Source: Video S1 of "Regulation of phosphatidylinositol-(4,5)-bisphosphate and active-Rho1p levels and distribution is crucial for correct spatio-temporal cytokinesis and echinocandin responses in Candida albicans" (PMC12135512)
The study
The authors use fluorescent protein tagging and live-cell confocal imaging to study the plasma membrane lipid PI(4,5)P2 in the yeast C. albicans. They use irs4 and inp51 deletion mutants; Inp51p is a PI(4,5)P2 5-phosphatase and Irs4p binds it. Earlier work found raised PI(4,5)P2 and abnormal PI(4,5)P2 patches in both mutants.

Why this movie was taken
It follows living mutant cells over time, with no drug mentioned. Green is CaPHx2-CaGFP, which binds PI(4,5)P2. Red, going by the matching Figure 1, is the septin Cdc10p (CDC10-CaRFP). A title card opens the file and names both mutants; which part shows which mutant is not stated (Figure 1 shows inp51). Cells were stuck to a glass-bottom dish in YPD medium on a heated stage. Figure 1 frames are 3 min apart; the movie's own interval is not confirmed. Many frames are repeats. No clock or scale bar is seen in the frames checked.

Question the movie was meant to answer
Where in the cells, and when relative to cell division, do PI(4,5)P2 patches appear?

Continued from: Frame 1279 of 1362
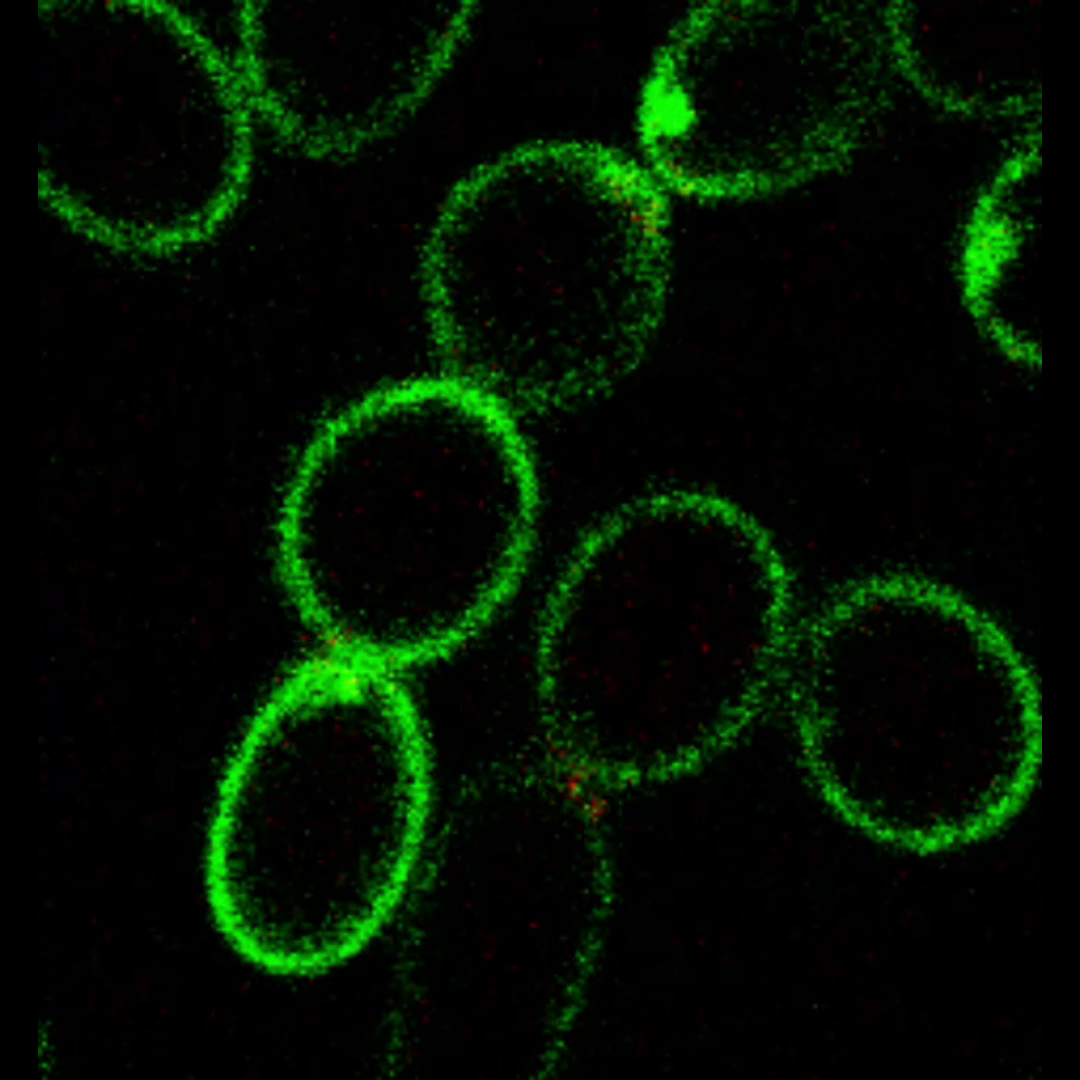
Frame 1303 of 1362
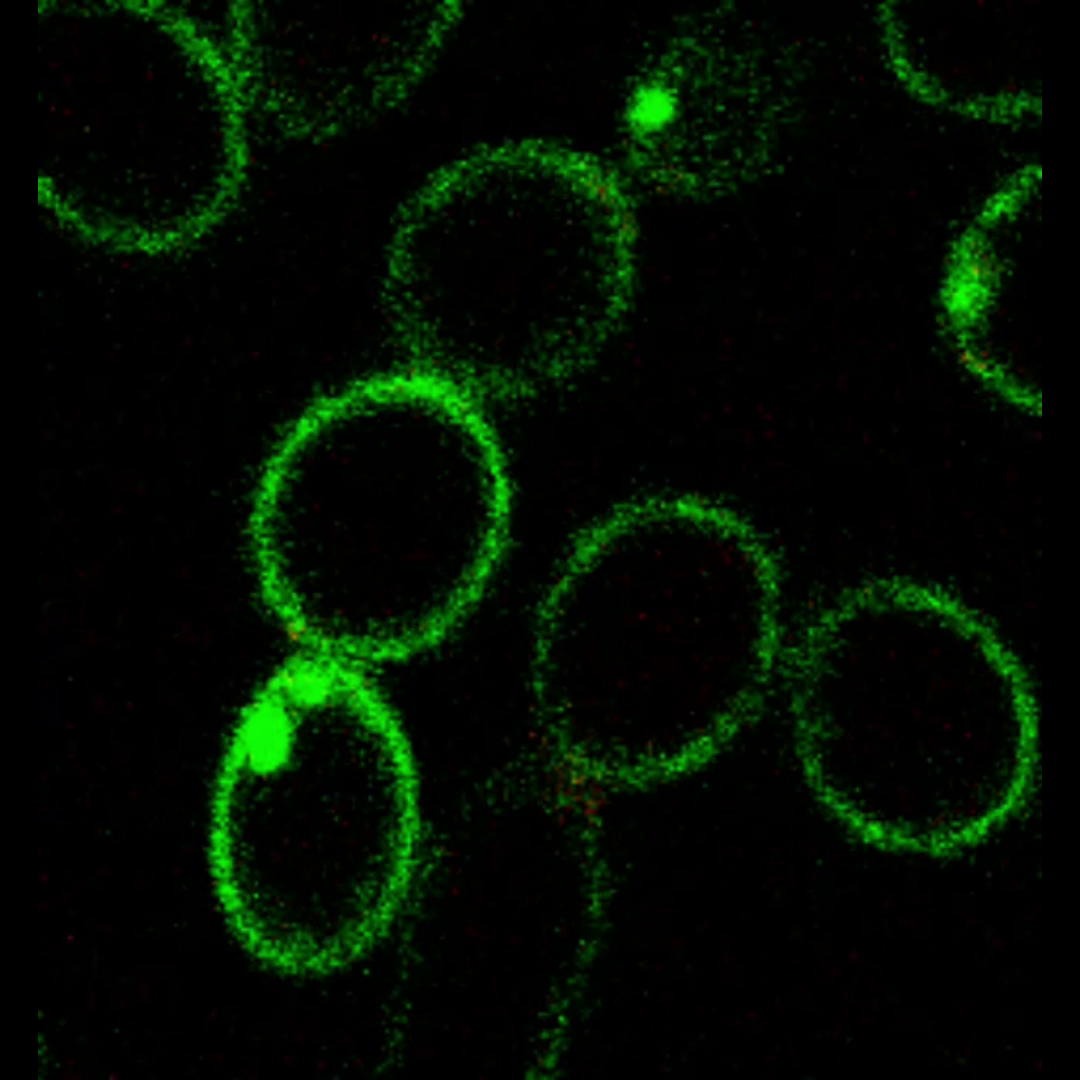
The daughter of the bright-rimmed cell continues to accumulate PI(4,5)P2 after its neck appears to have closed. In one recorded step the CaPHx2-CaGFP thickening spreads from the neck along one side wall, and in the next it forms two compact inward bulges, one at the neck and a larger one just beside it. Mother and daughter rims now look distinct, with only a faint Cdc10p spot on the mother's side of the junction, perhaps septin left from the collar or a new bud site. This strengthens the order of closure, then patch growth. The bulging shape fits membrane folding inward, though a patch sliding along the wall or a tilted section could also give two bodies.

The round cell's patch and its bud's patch appear together before the mother's fades again, so they are separate accumulations and last interval's apparent swap was probably focus. The bud's patch stays compact as its rim dims.

The elongated cell's neck still carries diffuse Cdc10p without a patch, so its earlier fading was not full disassembly.

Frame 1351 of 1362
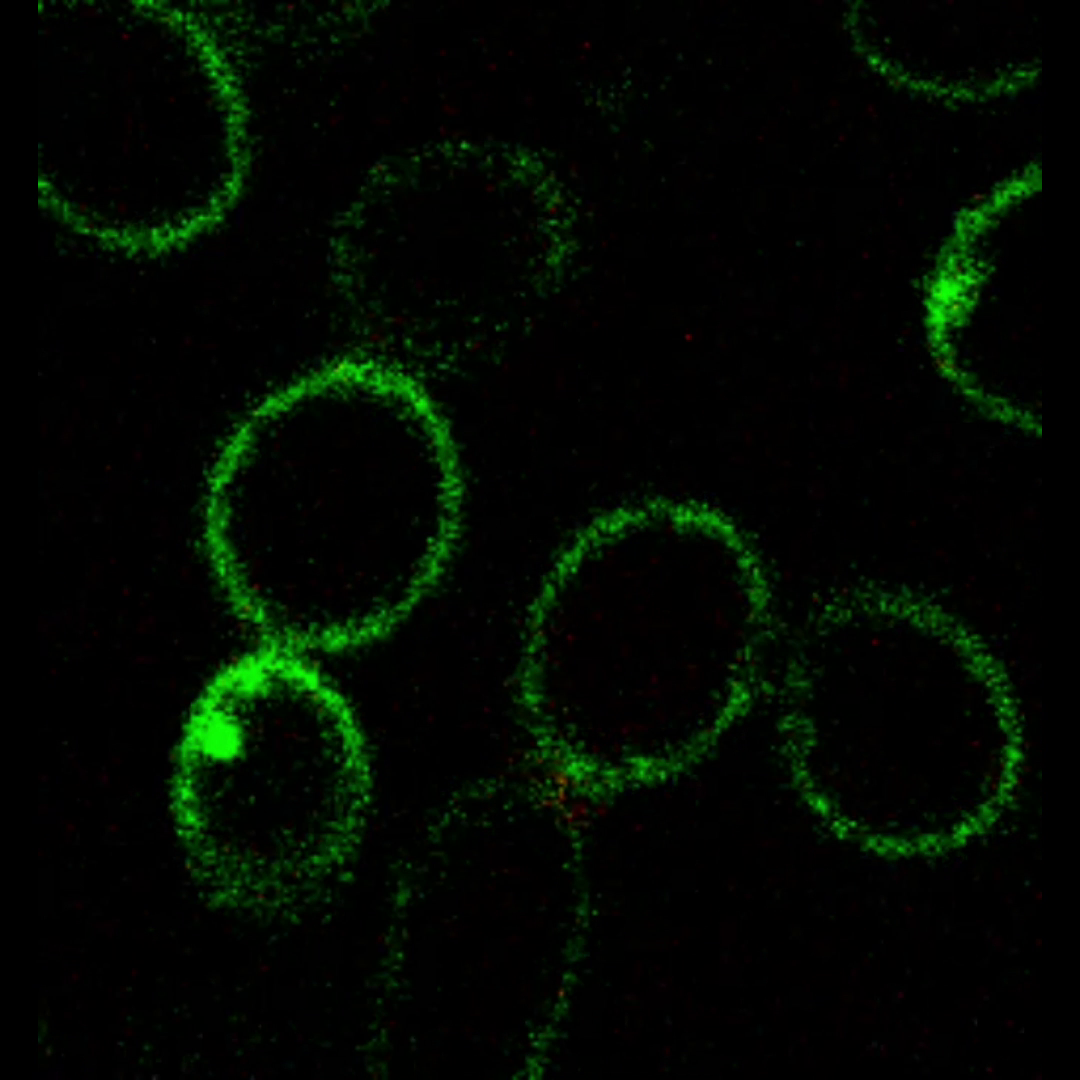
The daughter of the bright-rimmed cell keeps its PI(4,5)P2 accumulation after apparent division, but the patch is now settling rather than growing. Over about four recorded steps, its side-wall body shrinks from an elongated mass to a compact, round bulge still touching the rim, and the neck body becomes weaker. Some compaction is plausible, as in part 1a, but the daughter's far end blurs by the last step, so a tilted or shifted section could explain much of the loss. The mother's faint Cdc10p spot fades without a bud emerging, favouring residual septin over a new bud site, though bleaching could contribute.

The round cell's bud disappears with its patch as both cells leave focus, so clearance cannot be inferred. The edge cell's mass persists.

At the elongated cell's neck, diffuse Cdc10p remains and CaPHx2-CaGFP across the gap fluctuates without a lasting rise, so closure is not shown. A small focus brightens on the bud's rim beside the neck for one recorded step only, too brief to call a patch. Part 1b therefore supports persistent patches near division sites, with one well-observed birth.

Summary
Each mutant mother directs membrane and wall growth into a bud while a Cdc10p collar marks the neck; at division the neck closes. CaPHx2-CaGFP shows PI(4,5)P2 lining mothers and growing buds. In part 1a (about frames 682-760), buds emerge and enlarge without inward patches at their necks. The oval mother's bud stops lengthening near frame 745, its collar splits into two rings by 754-760, a daughter-side patch appears at 766, and the mother rebuds at 772-778. The elongated cell's bud slows, its collar weakens, and a second daughter-side patch appears by 802. Both persist to frames 856-916 while the mothers, and one daughter, bud again. In part 1b, a round cell carries a patch from the start (1087); Cdc10p gathers there from about 1111 and a bud grows out beside it. Another cell's bud is evenly rimmed until about 1231, when its growth nearly stops. By 1255-1267 membrane crosses its neck, and by 1279 a daughter-side patch appears; it becomes two bulges by 1303 and a compact body by 1351. Local failure to clear lipid after membrane delivery might explain this, but no wild-type cell is shown for comparison. Part 1a holds 40 distinct images and part 1b 23; their interval is unconfirmed.

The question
Largely, for a few cells. All three patches whose births were followed near necks arose on the daughter side, late in division. In the first, septin rings split one to three images before the patch, about 3-9 minutes if Figure 1's interval applies. In the third, the neck appears to close one or two images before the patch, which then grows through 1303; faint Cdc10p on both sides at 1279 suggests split rings. The second follows collar weakening without resolved rings. Patches therefore seem to appear during cytokinesis, after septin splitting, or just after it, not during bud emergence or growth (frames 700-760, 1111-1231). The link is not strict: some foci lie on side walls (frame 802), one probable division showed no patch (frame 916), and several patches had unseen births. It is also correlative, and *irs4* and *inp51* cannot be compared.

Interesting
First, the three followed neck patches formed in daughters, not mothers. Daughters might receive more lipid-making activity or secretory membrane, or clear PI(4,5)P2 less well. Confidence is moderate, given three events and a single plane. Imaging many divisions in three dimensions with a kinase or exocyst marker would test this.

Second, patches bulge inward, and the 1b daughter's largest body ends on its side wall, beside the neck (frames 1279-1351). Infolded membrane may slide away from its birthplace, which could also explain other side-wall foci. Confidence in bulging is high, in movement low. Electron microscopy and fast volume imaging, with a second membrane marker, could separate folding from lipid enrichment.

Third, the round cell assembles a septin collar at its patch: Cdc10p there rises from the level of ordinary membrane to about four times it (frames 1087-1171) as the bud grows. A patch-bearing daughter in 1a instead budded at the opposite pole (frame 916). Patches thus do not block budding, but might recruit septins or simply mark an old division site that is reused. In the study's companion movies, actin and Myo1p signal also sits on such patches in mutants. Confidence in the septin rise is high, in recruitment by the patch low. Mapping bud sites against patches in mutants and wild type would test it.

